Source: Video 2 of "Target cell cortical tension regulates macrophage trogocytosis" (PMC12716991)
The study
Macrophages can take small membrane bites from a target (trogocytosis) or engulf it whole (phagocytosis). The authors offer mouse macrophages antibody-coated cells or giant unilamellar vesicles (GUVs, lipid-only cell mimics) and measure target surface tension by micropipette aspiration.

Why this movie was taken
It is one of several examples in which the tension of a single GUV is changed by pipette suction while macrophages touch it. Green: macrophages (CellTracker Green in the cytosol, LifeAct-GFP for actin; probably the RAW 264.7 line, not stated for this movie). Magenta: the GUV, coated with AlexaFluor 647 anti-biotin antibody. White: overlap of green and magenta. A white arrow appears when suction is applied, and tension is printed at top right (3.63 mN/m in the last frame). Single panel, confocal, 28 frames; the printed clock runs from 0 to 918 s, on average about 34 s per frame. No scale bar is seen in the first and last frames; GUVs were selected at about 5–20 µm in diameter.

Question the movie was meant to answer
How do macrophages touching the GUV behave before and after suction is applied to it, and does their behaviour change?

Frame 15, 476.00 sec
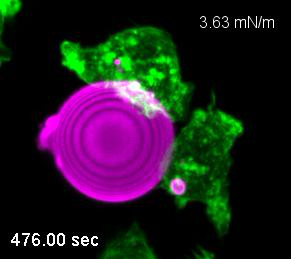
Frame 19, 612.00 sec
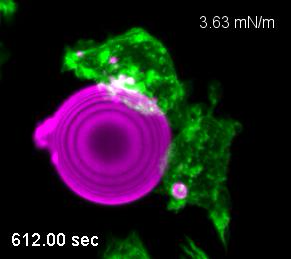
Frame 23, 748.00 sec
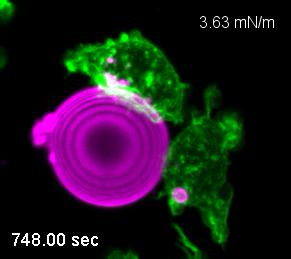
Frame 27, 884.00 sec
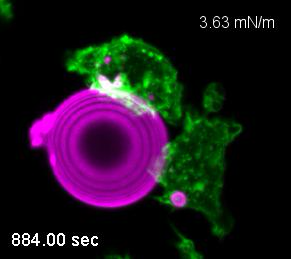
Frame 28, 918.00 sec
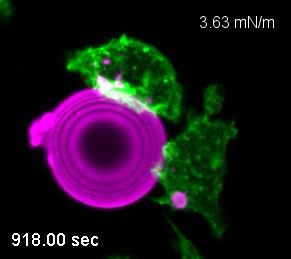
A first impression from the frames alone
Antibody-positive lobes are drawn out at 3.63 mN/m but stay attached for over 300 s. Frames: a low bulge at 476 s grows into two lobes by 578 s. They reach more than a fifth of the vesicle radius beyond the rim by 714 s. At 918 s the bases still join the contact through strong macrophage overlap. The pre-suction body came clear within about 70-100 s of its strongest overlap. Inference: drawing membrane out and cutting it off may depend differently on target tension, giving an arrested bite rather than a switch to engulfment. The pre-suction body may have been a small vesicle already stuck on, so the comparison is weak.

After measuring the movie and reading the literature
Long-lived membrane lobes, but not tension-specific
Two bright lobes stay next to an artificial vesicle inside one immune cell for over five minutes after the vesicle is stretched, but lobes also last minutes on slack vesicles in two other movies, so these films do not show that stretching stops the cell from cutting off a bite.

The tests the arrest claim needs cannot be run or came out against it. There is no 3D view, no lipid dye, no release of suction on this vesicle, and only one contact. The counts are two lobes at one macrophage on one vesicle; two other movies each give one low-tension counterpart.

What is seen: after suction raises the vesicle to 3.63 mN/m, antibody-bright material rises from the upper macrophage's contact. Above the local rim it is 0.06 of the vesicle radius at 476 s, 0.12 at 578 s and 0.19-0.22 from 714 s, so the first reader's 'a fifth' holds. By a path-brightness test that clearly finds the pre-suction body coming free (0.13 at 272 s), the left lobe never separates in frames 19-28 (0.84-0.99); the right lobe dips to 0.64-0.66. Lobes with no full gap for 306-340 s are therefore real in projection, but saturation could hide a gap.

The comparison behind the interpretation fails. The pre-suction body was not quickly cut: it sat on the rim at least 204 s, start unseen, before clearing. The 70-100 s figure starts from strongest overlap, another clock.

Low-tension vesicles also carry lasting lobes. In Video 1 at 0.27 mN/m a lobe from the contact remains for 272-476 s; in Video 3 one stays joined at 0.05 mN/m for 272-442 s. These counterexamples are imperfect: peak identity blurs late in Video 1, and the Video 3 lobe began at 1.7 mN/m while the macrophage was leaving focus. They are also shorter than 306-340 s, but all durations are cut off, so tension dependence is neither shown nor excluded. A spot near 48 degrees looks partly separated at high tension at 850-884 s (0.41-0.51) but reads 0.67-0.70 at 918 s, so it settles nothing.

Pulling by the macrophage is untested. From 578 s the lobe top stays still in the image while the vesicle recedes by about the 5 px that the lobes gain, and other landmarks shift. The earlier rise is not explained this way.

The source passages and figures read do not describe these lobes. They do say low-tension surfaces are more prone to deformation and scission, and their scaling predicts that tension suppresses bulging itself; a reviewer raised stalled attempts. The nearest paper I opened shows macrophages pulling protrusions for minutes, cutting within a frame and sometimes aborting; another shows bite attempts on particles that cannot be severed.

Most likely these are ordinary slow bite attempts or gathered membrane (about 60%), with satellite vesicles the main rival (about 25%). Tension-arrested scission remains possible at about 10%, from one contact.

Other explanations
1. Satellite vesicles or already severed fragments seen against the contact (about 25%). For: lobes brighter than the rim; bright knobs elsewhere on the GUV; right-lobe partial gaps 0.64-0.66; the paper's scaling gives 3.63 mN/m / 150 Pa, about 24 micrometres, for the smallest bulge, so true bulging of a taut membrane is unexpected (inference). Against: gradual growth from the contact; no gap at the left lobe.
2. Height gained through GUV, pipette or field movement rather than macrophage pulling (a contributor, compatible with the others). For; bottom-cell apex also shifts y 228 to 235. Against: first rise precedes most of the recession; the macrophage could itself push the GUV.
3. Tension-dependent arrest of scission, the first reader's idea (about 10%). For: neither of 2 lobes was seen to separate by 918 s. Against: low-tension counterparts; 1 small spot near 48 degrees looks partly separated at high tension at 850-884 s (path 0.41-0.51 at three smoothings), though it reads 0.67-0.70 at 918 s, so it is not a proven cut.
4. Pure focus or display artefact (about 5%). The display step precedes the lobes by over 200 s; z drift could alter the projection but not easily make two discrete lobes.

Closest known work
Nearest: PMC13253326 (opened, passages): macrophages stretch a target protrusion inward over <10 min, abscission falls within one 30 s frame, and some protrusions retract without detectable pinching. Same: slow attached protrusions, fast cutting, abortive cases. Differs: live cells, no controlled tension.
PMC12716991 (source, opened): same movie, and the idea that tension opposes deformation and scission; lobes not reported.
PMC8585483 (opened, passages): partial eating attempts on deformable IgG-coated gel particles that cannot be severed. Same: bite without scission. Differs: gel, stiffness rather than membrane tension.
PMC12873970 (opened, passages): simulation plus GUV experiments giving biting, pushing and engulfing. Same: stalled partial engulfment and GUV displacement. Differs: stalling is at the soft end; no scission modelled.
PMC3022012 (opened, passages): RAW trogocytosis of rituximab-coated B cells within minutes; no tension control.
PMC5576516 (abstract only): tube elongation raises local tension until scission, opposite in sign to arrest.
Left as new: only one instance of lobes persisting on a GUV held at 3.63 mN/m; no new mechanism.

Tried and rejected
A check's h90 values of 0.3-0.4 R include the free body and were discarded; a check replaces them. My first conclusion that the lobes fall short of a fifth of R held only for the fitted circle; a check with a local rim corrects it. The first Video 1 rim fit included satellites and was refitted. A check left-lobe entries for frames 17-18 pick up the free body's tail and were ignored. The Video 1 spot at 218-229 degrees, first taken as a second counterexample, was dropped as a possible captured vesicle. No micrometre sizes: no scale bar. Could not be run: 3D continuity, lipid or lumen dye, release of suction on this GUV, lifetime statistics.

